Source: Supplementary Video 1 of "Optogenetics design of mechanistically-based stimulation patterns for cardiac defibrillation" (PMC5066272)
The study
The authors build a wide-field macroscope that maps electrical activity across whole isolated, perfused mouse hearts and can also stimulate them with patterned blue light through Channelrhodopsin2 (ChR2). They use it to study arrhythmias and ways of interrupting them.

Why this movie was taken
It is the baseline recording of a heart in its own sinus rhythm, without induced arrhythmia. The heart is loaded with the red-shifted voltage-sensitive dye di-4-ANBDQPQ, and contraction is blocked with blebbistatin. It is probably a ChR2-expressing heart, as in the matching figure, though the caption does not say so. Single panel showing fractional fluorescence change (ΔF/F0): red is electrical activation, cyan is baseline. The processing used no spatial or temporal averaging, so pixel noise is expected. Filmed at 2,000 frames per second; the printed clock runs from 0.0 to 74.5 ms over 150 frames, 0.5 ms apart. The image is 100 × 100 pixels, about 0.1 mm per pixel; no scale bar is visible.

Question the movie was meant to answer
Where and when does electrical activation appear across the heart surface during sinus rhythm, and how does it change over time?

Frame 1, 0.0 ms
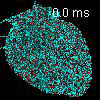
The ventricular muscle of this isolated, perfused mouse heart is electrically at rest, in the diastolic interval between activations. Di-4-ANBDQPQ sits in the myocyte membranes and reports their voltage. Its signal is near baseline over the whole surface, and the activated-looking pixels are scattered singly with no connected patch, as expected from unaveraged noise rather than depolarizing tissue.

The broad oval is mostly ventricular wall, tapering to what is probably the apex; the ragged tissue at the opposite end is probably the base, with atria and vessel stumps. In a normal beat, sinoatrial node cells fire spontaneously and the atria depolarize. The atrioventricular node delays the impulse, then the His-Purkinje system carries it rapidly to the ventricular endocardium. Sodium current and gap junctions spread it from myocyte to myocyte until it reaches the epicardium, the surface that dominates this view. Wherever Purkinje-fed wavefronts arrive first, the surface should show early breakthrough, often at several sites almost together.

Blebbistatin blocks myosin, so the heart can fire without contracting and shifting under the camera. The recording therefore asks where this intrinsic activation surfaces, and how it spreads and recovers, before any arrhythmia or patterned light is introduced.

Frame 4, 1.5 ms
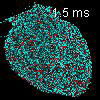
The ventricular muscle is still essentially at rest at 1.5 ms. The di-4-ANBDQPQ signal is slightly higher than before on the apical part of one lateral flank and at the apical tip, but the rise is no larger than the frame-to-frame scatter in parts of the wall that are equally quiet, and there is no connected patch. I would not call an onset yet; it needs the same tissue to keep brightening.

If the ventricles are about to fire, a faint, diffuse start would make sense. Red-shifted dyes such as di-4-ANBDQPQ collect signal from some depth, so an excitation wave travelling outward from the Purkinje-fed endocardium would probably begin to register before the epicardial cells fire fully. A beginning in the apical half would also fit the His-Purkinje route: in the adult mouse left ventricle, junctions between Purkinje fibres and muscle are most abundant about 20-30% of the way from apex to base and nearly absent at the base (PMC7957598). No coherent wavefront or direction of spread is visible.

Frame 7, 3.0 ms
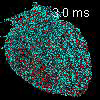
The ventricular myocytes on one lateral flank, from mid-wall toward the apex, are probably beginning to depolarize, while most of the epicardium is still at rest. The apical part of this flank rises clearly above the scatter by 2.0-2.5 ms, and at 3.0 ms activated pixels are denser there, the baseline signal between them is weaker, and the rise has extended toward the mid-wall. That persistence makes local activation more likely than noise, though the patch has no sharp edge. Scattered activity near the base and on the opposite wall comes and goes from frame to frame, so I do not count it as activation.

A weak, patchy start would fit a wavefront rising through the wall from Purkinje-fed endocardium, with resting and firing cells mixed beneath each pixel. Whether this becomes a true breakthrough depends on the flank strengthening as sodium current recruits neighbouring myocytes.

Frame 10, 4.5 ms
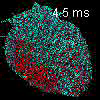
The ventricular myocytes on the suspected flank are now firing: this is the first clear epicardial breakthrough of the sinus beat. The di-4-ANBDQPQ signal becomes a connected patch by 3.5 ms and strengthens over the next millisecond. By 4.5 ms it runs several millimetres along the flank, from mid-wall toward the apex, and has extended somewhat toward the base.

Almost 5 mm of flank passes half of its upstroke between about 3.3 and 4.4 ms, whereas a wave creeping from one point at typical mouse ventricular speeds, roughly 0.5 mm per ms, would cover far less in this time. The wavefront has therefore probably risen through the wall from a stretch of endocardium that Purkinje fibres excited nearly synchronously. Sodium current through gap-junction-coupled cells should now add sideways spread.

The base remains largely at rest. The apical tip and the adjoining lower end of the opposite wall are easy to overlook because their signal is weaker, but they rise from about 3.5 ms and are about halfway through their own upstroke by 4.5 ms. The tissue between them and the flank has not yet risen, so this is probably a second breakthrough.

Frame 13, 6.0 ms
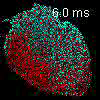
The flank breakthrough is now spreading as a wave and merging with the separate activation at the apex. Between 4.5 and 6.0 ms more myocytes on the flank fire, turning a speckled patch into a nearly continuous one. Its edge moves a little over 1 mm toward the base, at roughly 1 mm per ms. That is fast for spread through ordinary muscle alone, so sodium current recruiting cells through gap junctions is probably helped by further wavefronts arriving through the wall, although fibres running along the path could also speed it. The edge toward the mid-wall advances less.

The apical myocytes, already mid-upstroke at 4.5 ms, become plainly activated by 5.0-5.5 ms. The stretch between flank and apex passes half of its rise only at about 5-6 ms, about 1 ms after the tissue on both sides of it, and by 6.0 ms activation runs almost unbroken from flank to apex. A wave crossing the surface from flank to apex would have had to excite that stretch first, so a second Purkinje-fed wavefront surfacing near the apex is the likelier explanation. About half of the visible surface is now past its half-upstroke. The central base and upper opposite wall remain mostly at rest, consistent with late basal activation.

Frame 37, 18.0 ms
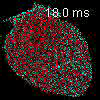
The ventricles have completed their main wave of depolarization and are now repolarizing, with the basal half lagging behind. After 6.0 ms excitation runs from the flank and apical breakthroughs toward the base along both sides of the visible wall. Myocytes pass half of their upstroke at about 6 ms in the mid-wall, 8 ms in the upper opposite wall and central basal half, and 9 ms or later at the basal margin. Nearly the whole visible surface has fired by about 11 ms. This apex-to-base order matches other isolated mouse hearts in sinus rhythm (PMC7953022).

The apex and early-firing flank peak near 6.5 ms and start to decline while the base is still depolarizing, so the surface average falls only after about 11-13 ms. By 18.0 ms the apex and flank keep a little under two-thirds of their peak di-4-ANBDQPQ signal, whereas the central basal half keeps about four-fifths. The opposite wall looks dim mainly because its peak signal is weaker. Compression smooths some patches, so their square edges are not tissue boundaries.

Mouse ventricular action potentials begin to repolarize quickly because strong transient outward and other potassium currents act early. In other mouse hearts early repolarization follows the activation front (PMC7953022), and the same order here suggests that each region starts to recover largely according to when it fired.

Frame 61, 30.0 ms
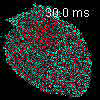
The ventricular myocytes are only about halfway back to rest, and repolarization lags most in the central part of the basal half. Averaged over the surface, the di-4-ANBDQPQ signal falls from about three-quarters of its peak rise at 18.0 ms to a little under half at 30.0 ms. The flank and apex pass half-recovery at about 22-23 ms, the upper opposite wall at about 26-27 ms and the central basal half at about 29 ms. Only this basal patch still stands out as plainly activated, partly because its signal was largest, but the dulled remainder has not returned to its starting level.

The patch dwindles roughly in place and no new wavefront appears, so this is recovery from the same beat. The decline takes far longer than the local upstroke. Sodium channels open almost explosively, whereas potassium currents restore voltage gradually, and calcium extrusion by sodium-calcium exchange probably sustains a low, late depolarization.

From half-upstroke to half-recovery takes roughly 18-21 ms in most regions, with only a slight excess in the central basal half. Late arrival of the wave therefore probably explains most of the basal lag, and a longer local action potential at most a small part of it.

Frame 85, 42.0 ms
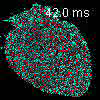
The ventricular myocytes are still finishing repolarization at 42.0 ms, in a slow tail that is now nearly the same everywhere. The last distinct di-4-ANBDQPQ patch, in the central basal-to-mid wall, fades into its surroundings between 30.0 and about 40 ms. Activated pixels are then scattered over the whole surface without a connected patch, but they are more frequent, and the baseline signal is weaker, than at 0.0 ms. Averaged over the surface, roughly a quarter to a third of the peak rise remains.

A steep early fall followed by a long, shallow tail is typical of the mouse ventricle, whose action potential has no real plateau. Probably calcium released during the beat is being extruded by sodium-calcium exchange, which carries inward current and holds the membrane slightly depolarized, while inward-rectifier current pulls it back toward rest. This dye reports voltage and not calcium, so the balance of currents is inferred.

No second wavefront appears, so there is no sign of re-entry or an ectopic beat so far. The next beat should wait for the next sinoatrial impulse; isolated mouse hearts usually beat at intervals well over 100 ms.

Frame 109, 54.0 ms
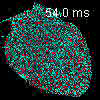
The ventricular myocytes continue to creep back toward rest between 42.0 and 54.0 ms. The change is too gradual to catch by comparing neighbouring frames, but the surface-averaged di-4-ANBDQPQ signal keeps falling, from roughly a quarter to a third of its peak rise to about a fifth or less. The pixels with raised signal at 54.0 ms form no connected patch and do not build on the frames just before, so they are noise on a falling signal and not a new onset. The muted contrast between about 49 and 53 ms comes from compression.

This slow, uniform decline supports the reading of one beat running to completion. The wave excited nearly the whole visible surface, so it probably died out for lack of excitable muscle ahead of it: the cells behind it were still refractory, because their sodium channels were inactivated. As the membrane nears rest those channels should be recovering, yet no wavefront is visible to re-excite the muscle. Nor is there a visible afterdepolarization: the tail only falls and never turns upward, although small or deep voltage changes could be lost in the noise.

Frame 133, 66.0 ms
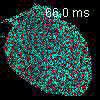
The ventricular muscle is almost back at diastolic rest by 66.0 ms. The surface-averaged di-4-ANBDQPQ signal falls a little further after 54.0 ms, leaving roughly a tenth of its peak rise, and no region brightens as a patch. The muted contrast from about 61 to 65 ms comes from compression, but the fall also shows when only full-contrast frames are compared, so it is not produced by that.

Working ventricular myocytes normally settle at a steady resting potential and wait to be driven, because their strong inward-rectifier current resists drift. Sinoatrial cells have little of this current, so funny current, calcium cycling and calcium channels can slowly bring them to threshold. That pacemaker climb is probably under way now, out of sight. No coherent signal appears in the probable atrial tissue at the base either, so the next sinus impulse gives no visible sign yet, although weak atrial activity could be lost in the noise.

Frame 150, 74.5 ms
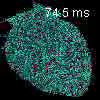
The ventricular muscle reaches its starting resting level as the recording ends, with no new activation between 66.0 and 74.5 ms. The last few per cent of the di-4-ANBDQPQ rise disappear, and the surface average at 74.5 ms is close to that at 0.0-1.5 ms. A few small clusters of raised signal in the mid-to-apical wall were not building in the frames just before, so they are probably noise. Compression mutes the contrast over most of this interval, so a faint onset could be hidden.

The movie therefore captures one sinus-driven beat. Breakthrough comes on one flank and then near the apex, both by about 4.5 ms. Nearly the whole visible surface has fired by about 11 ms, half-recovery follows at about 22-29 ms, and return to rest is complete only at about 70 ms. The sequence fits rapid Purkinje delivery followed by spread from myocyte to myocyte. The next beat lies beyond the recording, so the cycle length must exceed about 70 ms, but the movie cannot give the heart rate or show that the rhythm is regular.

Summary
In an intrinsic beat, sinoatrial node cells fire and the impulse crosses the atrioventricular node; His-Purkinje fibres then deliver it to the ventricular endocardium. Sodium current and gap junctions carry it through the muscle, and potassium currents restore rest. The movie shows only the ventricular part, reported by di-4-ANBDQPQ.

The ventricles were at rest at 0.0 ms. Myocytes on one flank began depolarizing at about 2.0-3.0 ms and formed a clear breakthrough by 3.5-4.5 ms. The apex followed within about a millisecond, passing half of its rise at about 4.2 ms. The wave then ran toward the base along both sides of the visible wall, and nearly all of the surface had fired by about 11 ms. The flank and apex were half recovered at about 22-23 ms and the central basal half at about 29 ms. A slow tail followed: a little under half of the rise remained at 30 ms, about a quarter to a third at 42 ms and roughly a tenth at 66 ms, with the starting level reached at about 70-74 ms. There was no visible re-entry or second beat. The wave probably ended because the tissue behind it was refractory.

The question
The movie answers this well for the ventricular surface in view. Activation first surfaces on one lateral flank, from mid-wall toward the apex (half-upstroke about 3.3-4.4 ms), and near the apex and adjoining opposite wall (about 4.2-4.4 ms). It reaches the mid-wall at about 6 ms, the upper opposite wall and central basal half at about 8 ms, and the basal margin at about 9 ms or later. The front moves from the flank toward the base at roughly 1 mm per ms, using the stated scale. Other isolated mouse hearts in sinus rhythm also activate from apex to base (PMC7953022). In one study of the mouse left ventricle, first breakthrough was usually apical but lay higher along the left margin in 30% of hearts (PMC7957598); whether the flank here is the left margin is not established.

Recovery begins in the early-firing tissue and ends in a nearly uniform tail. Display contrast and compression make the remaining fractions approximate. Slow dye drift is an unlikely cause of the tail, because another recording from this study, Supplementary Video 2, holds a flat baseline before its beat and then shows a similar tail. Atrial activation, the far side and beat-to-beat regularity are not shown.

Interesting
First, the apex probably has its own breakthrough. Apical myocytes pass half of their rise about 1 ms before the tissue separating them from the flank, which a single surface wave would have to cross first. Confidence is moderate: the timing precedes the compression refresh at 6.0 ms, but the apical signal is weak and this is one beat. Activation maps from uncompressed data, averaged over beats, with Purkinje labelling, would test it.

Second, half-recovery tends to come later in regions that fire later. The dim opposite wall seems to fade early mainly because its signal is weaker; relative to its own peak it does not recover early for its activation time. Half-duration is roughly 18-21 ms in most regions, slightly longer in the central basal half. Confidence is moderate, since noise blurs regional durations and their cause is not shown. Normalized durations under local pacing, with transient-outward-current block, would help.

Third, no coherent atrial signal precedes the flank's activation. The atria probably fired before recording began: a similar preparation had an atrioventricular delay of about 70 ms (PMC6117584), far longer than the few milliseconds recorded here before ventricular onset. A longer recording with an electrocardiogram would tell.

